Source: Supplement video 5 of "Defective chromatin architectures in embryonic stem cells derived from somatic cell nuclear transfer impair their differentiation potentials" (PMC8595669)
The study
The authors derive mouse embryonic stem cell (ESC) lines from fertilized blastocysts and from blastocysts made by somatic cell nuclear transfer, compare their chromatin and 3D genome organization, and test how the lines differentiate as embryoid bodies (EBs).

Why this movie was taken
It is part of a test of what extra Msc, a gene reported to be involved in the development of various muscles, does during differentiation. It shows a day 10 EB from F35, a female fertilized-ESC line, overexpressing Msc (Msc OE). Empty-vector EBs were filmed separately as controls. Cardiomyocytes arising from mesoderm can make EBs contract spontaneously after about 7–12 days, so EBs are checked for beating. Single panel, transmitted light, no fluorescent marker visible; the EB is the large dark mass. The bar is labelled 100 pixels (in Chinese), not a physical length. Frame interval and real duration are not stated.

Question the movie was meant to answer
Does this EB show any spontaneous movement during the recording, and if so, where and with what rhythm?

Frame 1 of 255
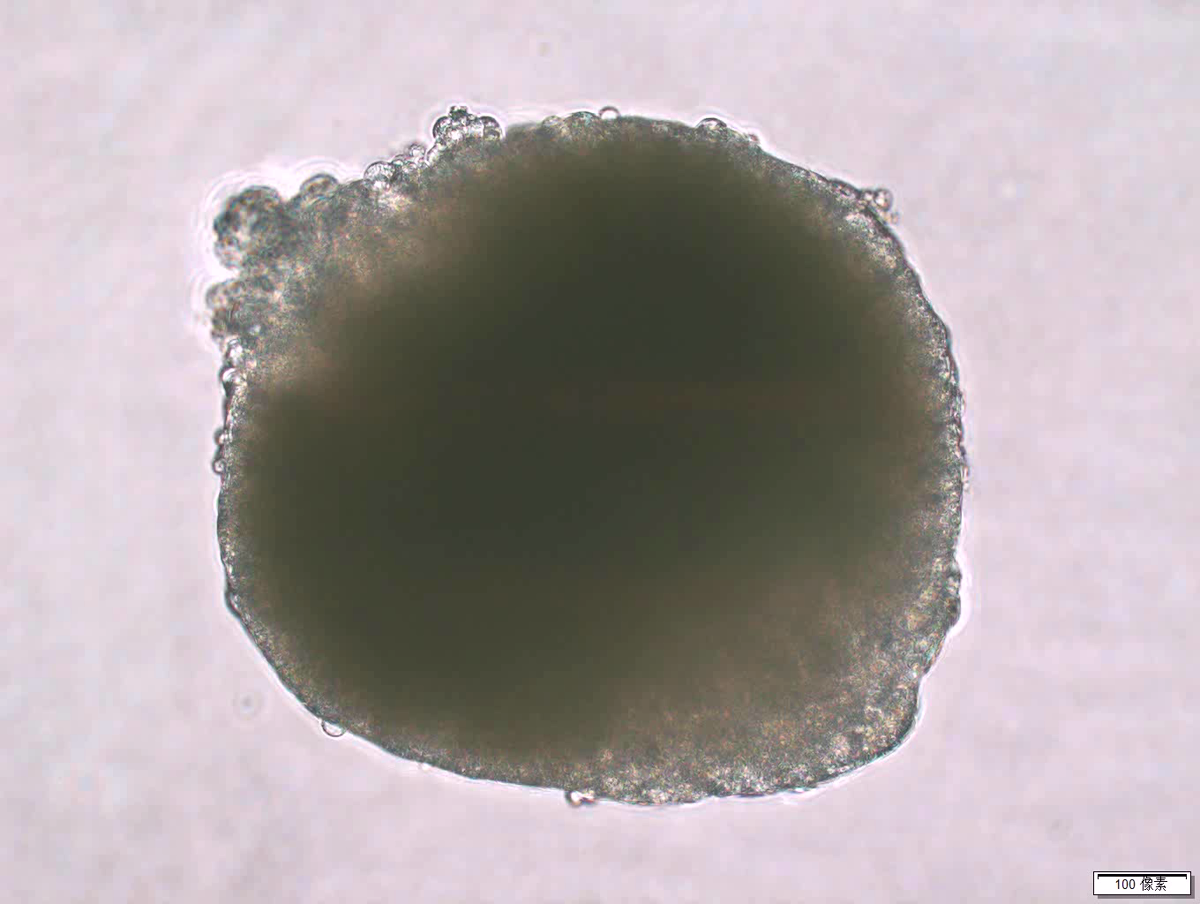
This embryoid body is a free aggregate of differentiating ESC descendants, and at day 10 some of its mesoderm may have become cardiomyocytes. In other EBs, pacemaker-like cardiomyocytes depolarize spontaneously. Calcium enters and triggers further release from the sarcoplasmic reticulum, sarcomeres shorten, and gap junctions pass the impulse to neighbours, so a patch twitches rhythmically and tugs on passive tissue around it. Msc encodes musculin, a bHLH transcription factor known from other work mainly as a repressor that influences muscle lineages. The test is whether an EB with extra Msc contains a working contractile patch; this movie alone cannot show that Msc caused any beating.

The EB is now a compact, cohesive mass. Its centre is too thick to transmit much light, so its cell types, any cavity and any dead core are hidden. Around most of the margin, cells form a thinner rim with a smooth, continuous boundary, probably an epithelial, endoderm-like covering. At one shoulder this gives way to rounded lobes and loosely attached cells, perhaps budding tissue or cells being shed or dying. One still frame cannot reveal contraction or identify cardiomyocytes. Repeated inward pulls on the rim and its attached cells would reveal beating, whereas whole-body drift would not.

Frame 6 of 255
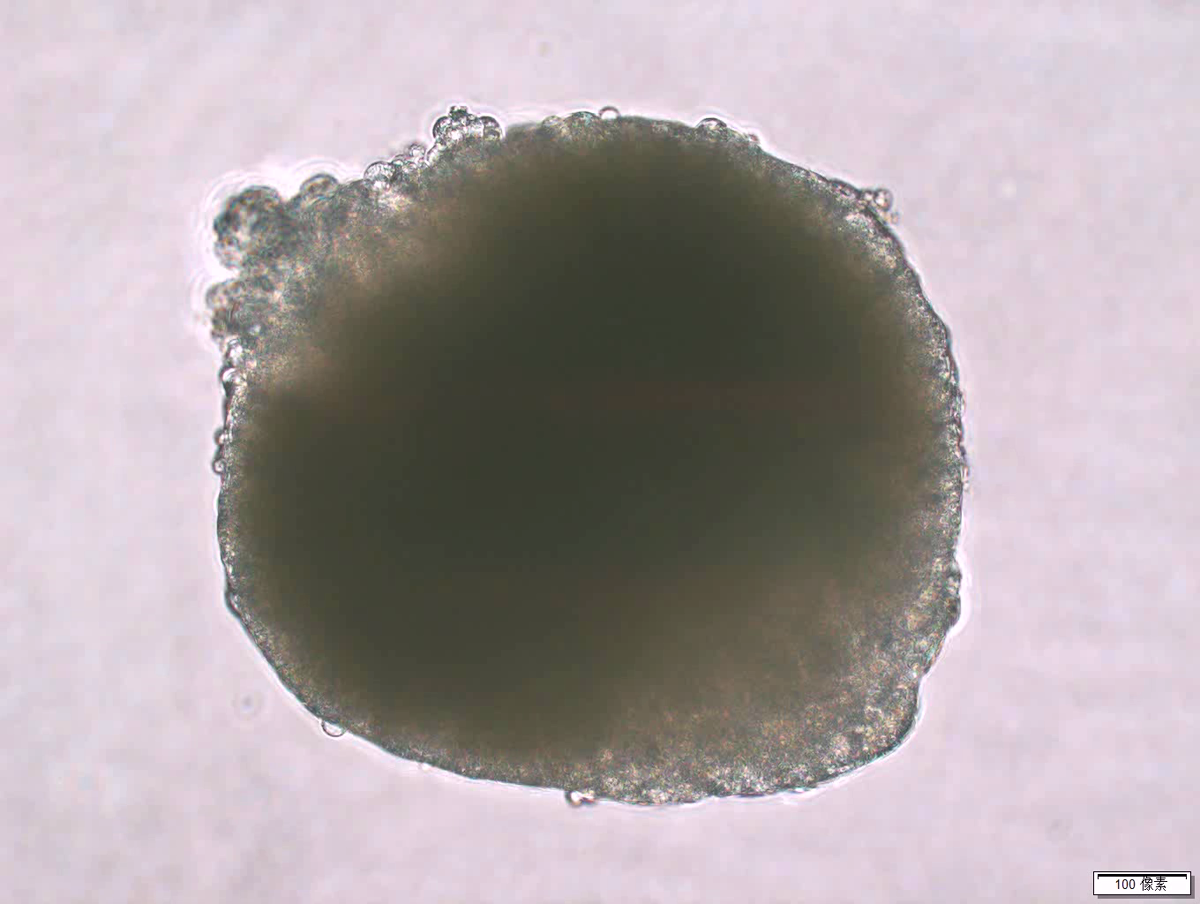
The embryoid body makes no visible contraction over these six frames. The rim, the lobed shoulder and the loosely attached surface cells keep their positions relative to one another, with no inward tug or recoil, and the whole aggregate does not drift either. The faint tonal shifts in the opaque core are no larger than frame-to-frame flicker, so they are not evidence of tissue moving inside.

This quiet stretch does not rule out cardiomyocytes. A beating patch relaxes between beats while its pacemaker cells slowly depolarize toward threshold, and without a known frame interval these frames may cover only part of such a pause. Alternatively, the embryoid body may have no working contractile patch, or one too small or too deep to pull on the visible margin. For now, the interval gives a resting shape against which any later twitch can be judged.

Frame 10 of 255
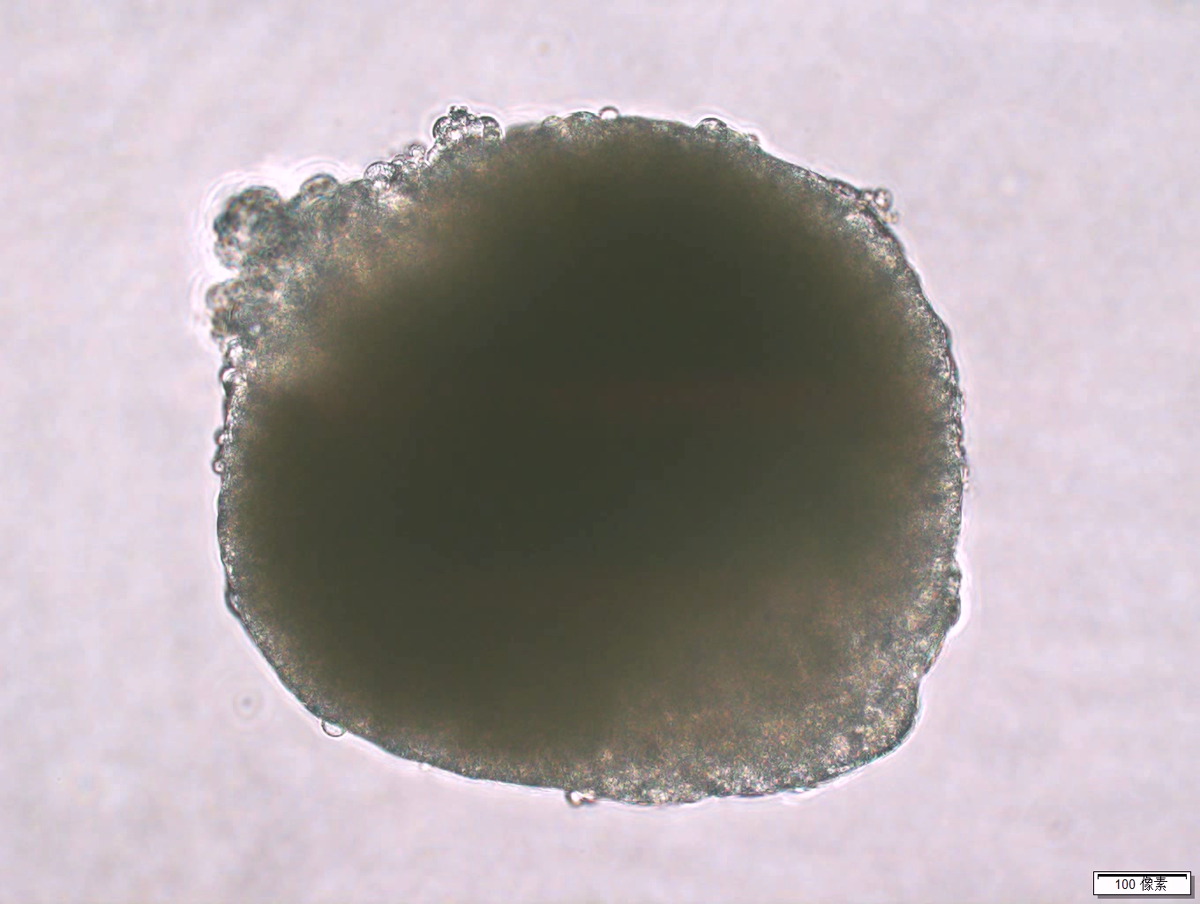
The embryoid body remains mechanically quiet through frame 10. The smooth rim, the lobed shoulder and the small cells attached around the margin all hold their spacing, and even the rounded cells on the shoulder opposite the lobes, which a tug on the rim beneath should carry along, stay in place. Shading within the opaque core varies only about as much as it does between neighbouring frames, so it gives no sign of a hidden contraction.

The stillness now covers ten frames, but that is a small part of the recording and its real duration is unknown. It makes a rapid beat strong enough to move the margin less likely, provided the frames sample time closely enough to catch one. A slow or intermittent pacemaker between beats, a weak or buried patch, and a complete absence of working cardiomyocytes all remain possible.

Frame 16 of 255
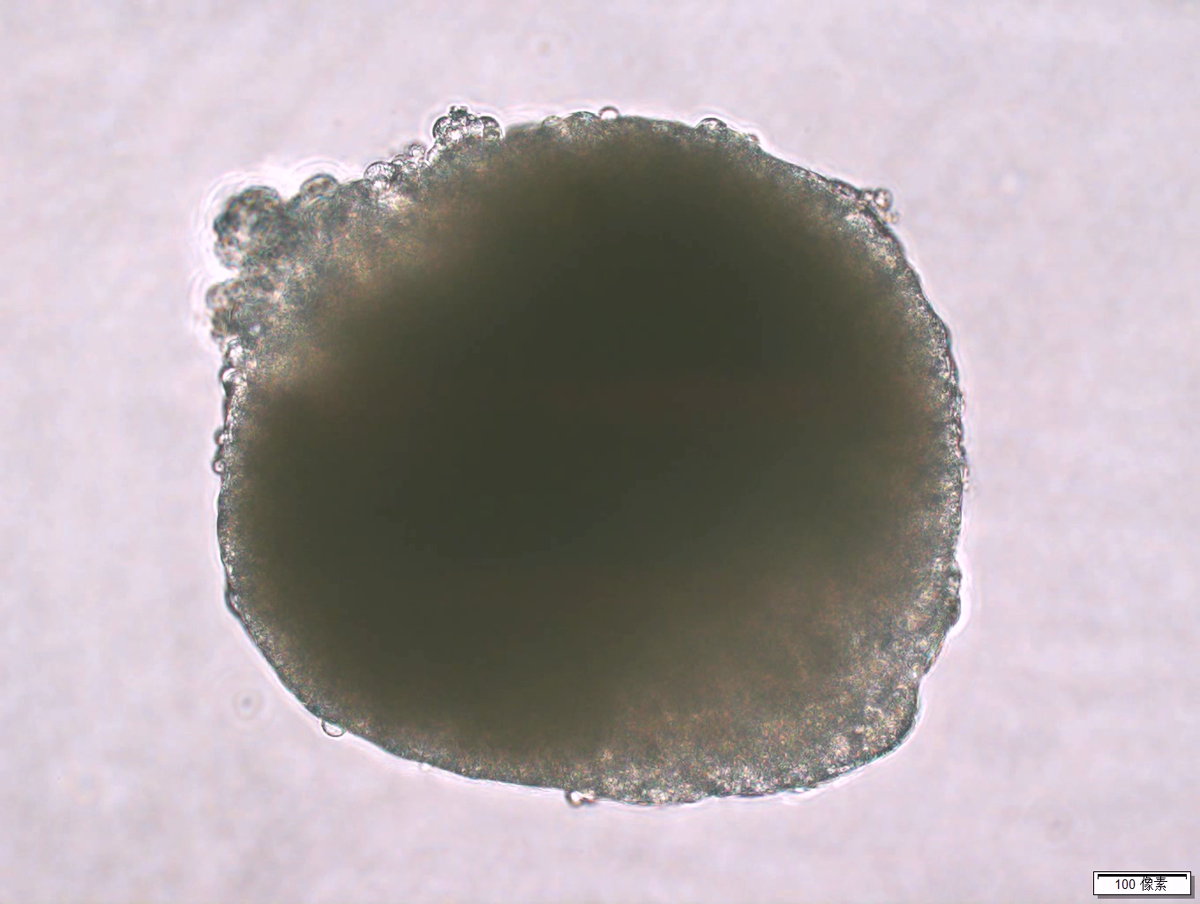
The embryoid body stays mechanically quiet through frame 16, showing no twitch or recoil. The most informative region now is the thinner, more translucent tissue diagonally opposite the lobed shoulder, where internal texture can be followed some way in from the rim. Its granular pattern and the small cell cluster attached to the nearby margin hold their positions, and shading changes there are no larger than flicker between neighbouring frames.

That argues against a beating patch pulling on this part of the outer tissue during these frames, since coupled cardiomyocytes shortening together should shift the texture around them as well as the outline. It says much less about the opaque core, where a small contraction could be absorbed by compliant tissue before reaching the surface. A pause between slow beats and a lack of working cardiomyocytes still look the same here.

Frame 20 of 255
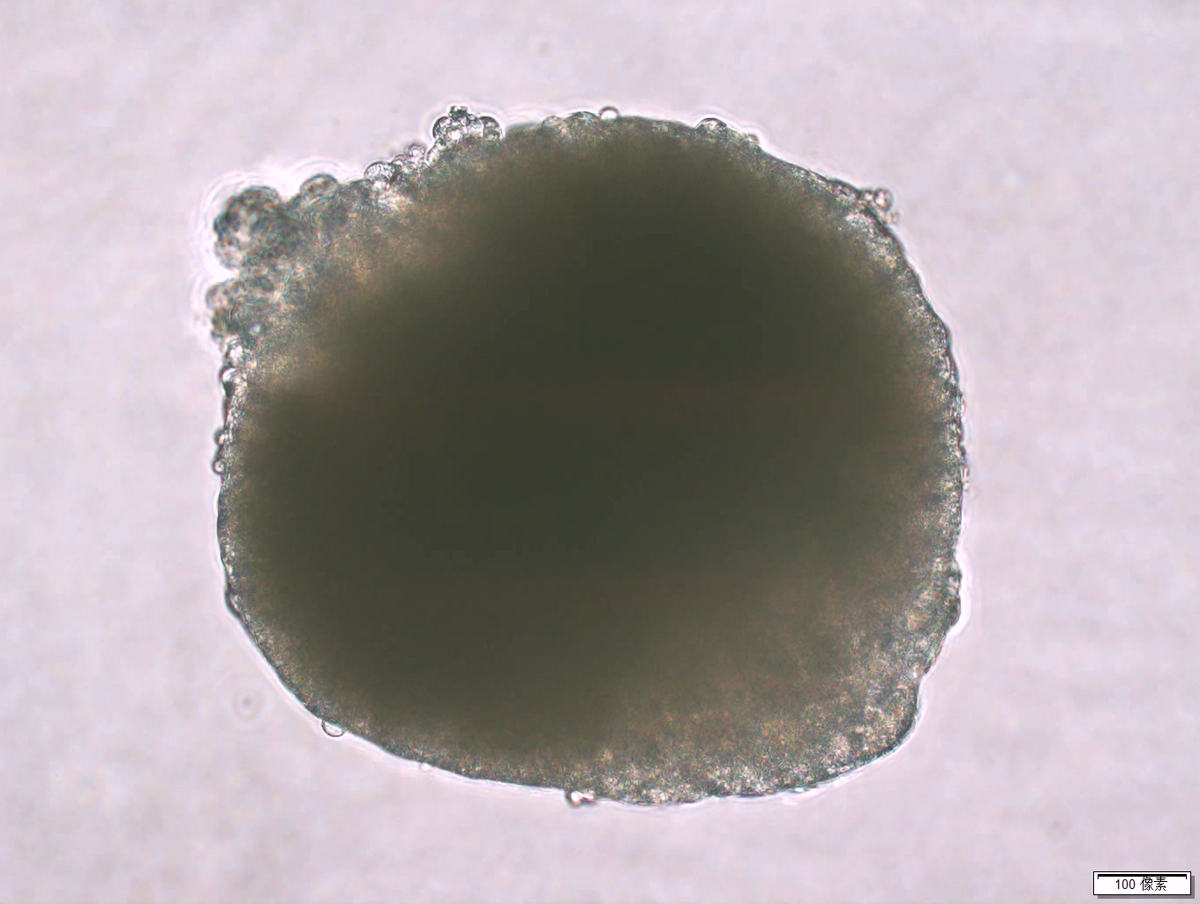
The embryoid body still shows no contraction through frame 20. The rim beside the thicker part of the core keeps its curvature, and the small cell clusters attached along it neither approach one another nor get pulled inward and released. The lobed shoulder and the thinner tissue opposite it are equally still. Faint shading shifts deep in the core come without any displacement of the overlying rim, so they are better read as image noise in nearly opaque tissue than as cells shortening.

The steady outline also shows no slow tightening or relaxation of the outer cell layer over these frames. Any tension in that layer is therefore probably balanced by the tissue it encloses. The choice between a long pause before a beat and no working contractile patch remains open.

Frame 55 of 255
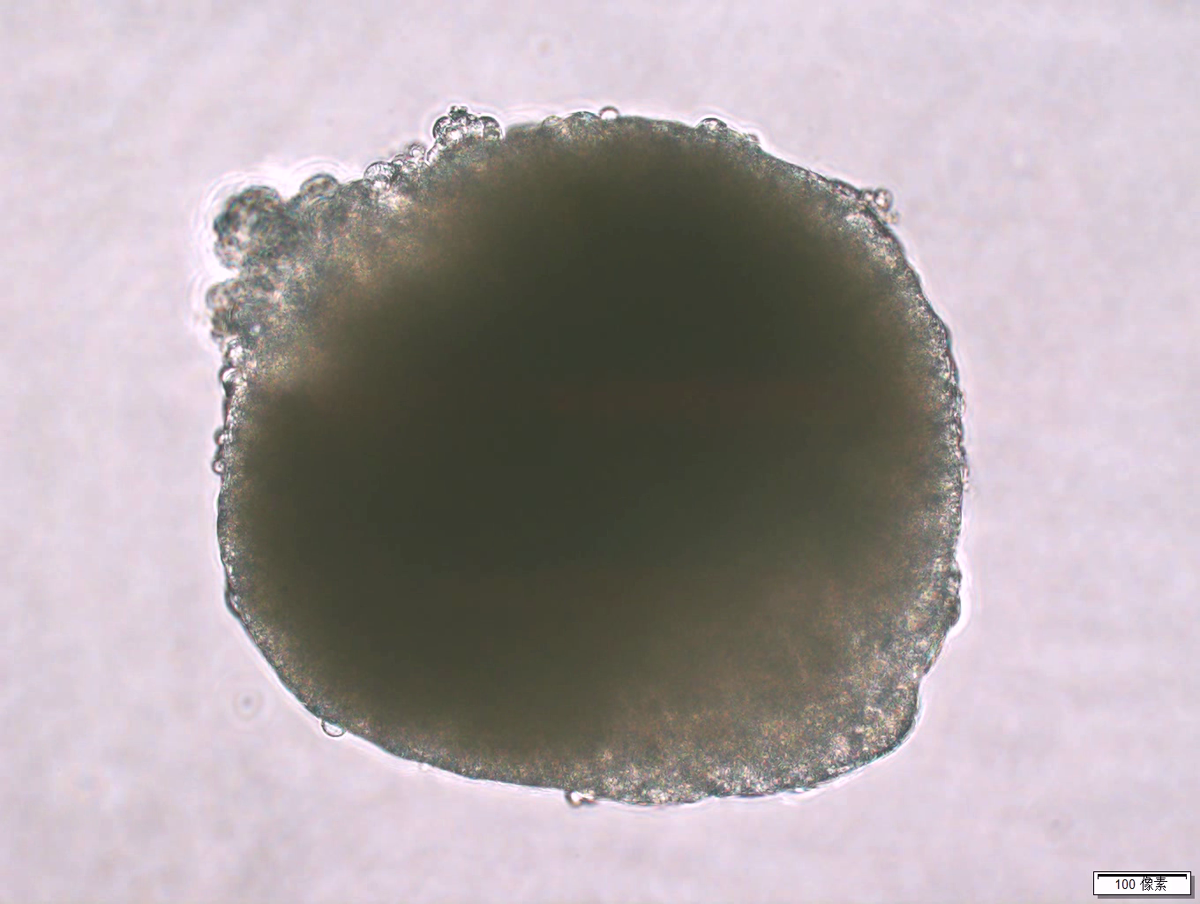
The embryoid body still shows no beat, and its resting shape is unchanged at frame 55. Along the flank below the lobed shoulder, the paired round cells on the margin and the blister-like cell farther round keep their spacing and their seat on the rim. Throughout frames 20 to 55, neither this flank nor any other stretch of the margin is pulled inward and released, and the remaining shading changes in the core are only flicker. I therefore cannot assign a site or rhythm of contraction.

This weakens the idea of a frequently firing cardiomyocyte patch coupled to the outer tissue, because its shortening should repeatedly drag these attached cells with it. Weak shortening deep in the core could still be absorbed by compliant tissue, and a slow pacemaker could still be between beats. Cardiomyocytes could also be present but electrically silent or too immature to pull, so stillness does not show that the lineage failed to form or that Msc blocked it.

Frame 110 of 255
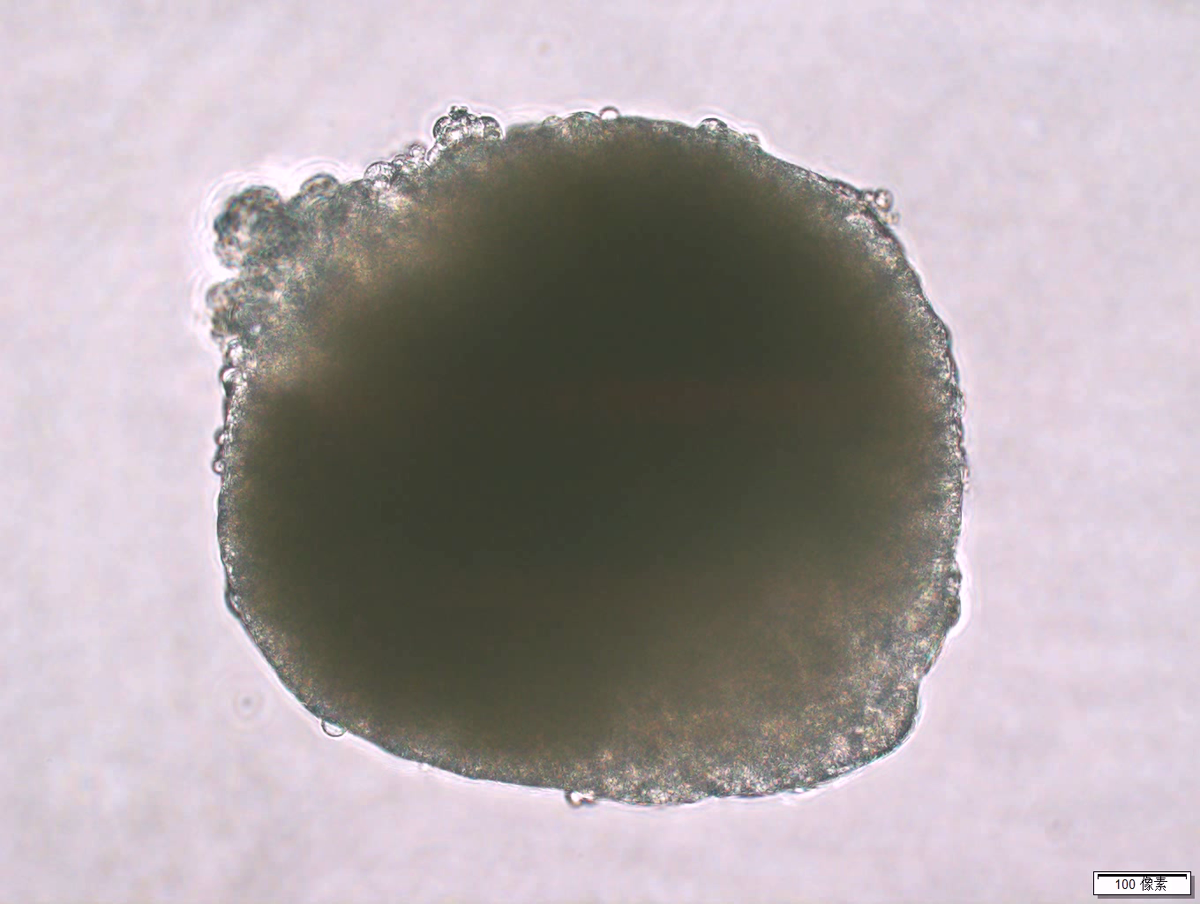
The embryoid body is still in the same resting state at frame 110, with no visible beat and no lasting change in shape. Throughout frames 55 to 110, the paired round cells on the flank below the lobed shoulder, the blister-like cell farther round and the rim between them stay in register. The core darkens by about 2% early in this stretch and recovers by about frame 86, but the surrounding medium dims and recovers with it, so this is a change in illumination and not tissue thickening or shortening. A sustained rhythm strong enough to move the margin is therefore unlikely, although shortening confined to the core could be missed.

The loosely attached cells and shoulder lobes also keep their arrangement, so no shedding, budding or spreading is evident. Those processes usually take minutes to hours, so the recording is probably too short to show them. The outer tissue looks mechanically passive here, but whether cardiomyocytes are absent, silent or too weakly coupled to pull on it remains unresolved.

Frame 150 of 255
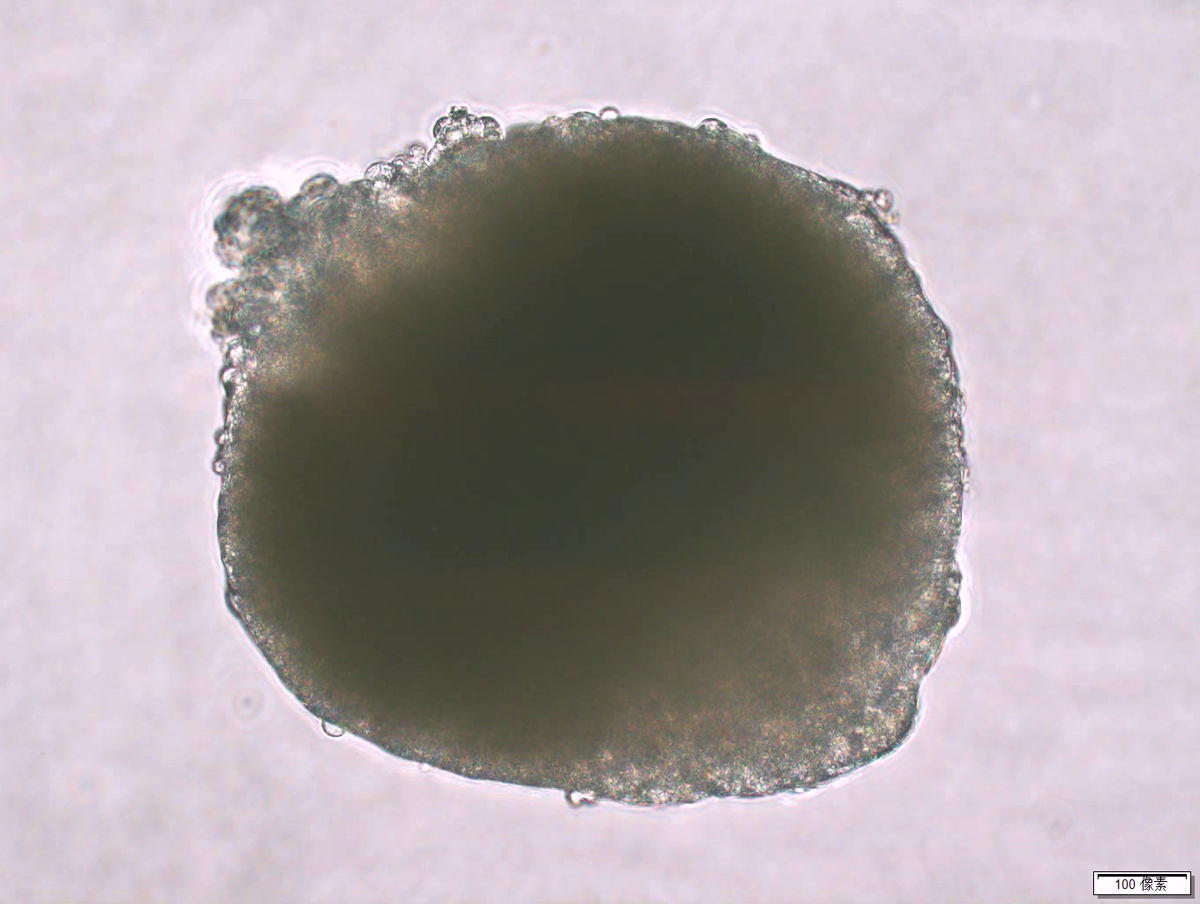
The embryoid body remains in its resting state at frame 150, with no contraction visible and no lasting change in shape. The most telling site is the translucent tissue opposite the lobed shoulder, where the rim dips inward beside a small bulge. Shortening by coupled cardiomyocytes nearby should deepen or flatten that dip and drag the granular tissue beneath it, yet from frame 110 onward both hold their form. Faint tonal changes recur there and in the core at a fixed ten-frame interval, but they occur in the cell-free medium too and displace nothing, so this regular flicker is not a beat.

This extends the evidence against a patch that often pulls on the outer tissue. Small movements below this resolution, or shortening absorbed deep in the core, remain possible. No site or rhythm can be assigned, and the stillness alone says nothing about whether Msc is responsible.

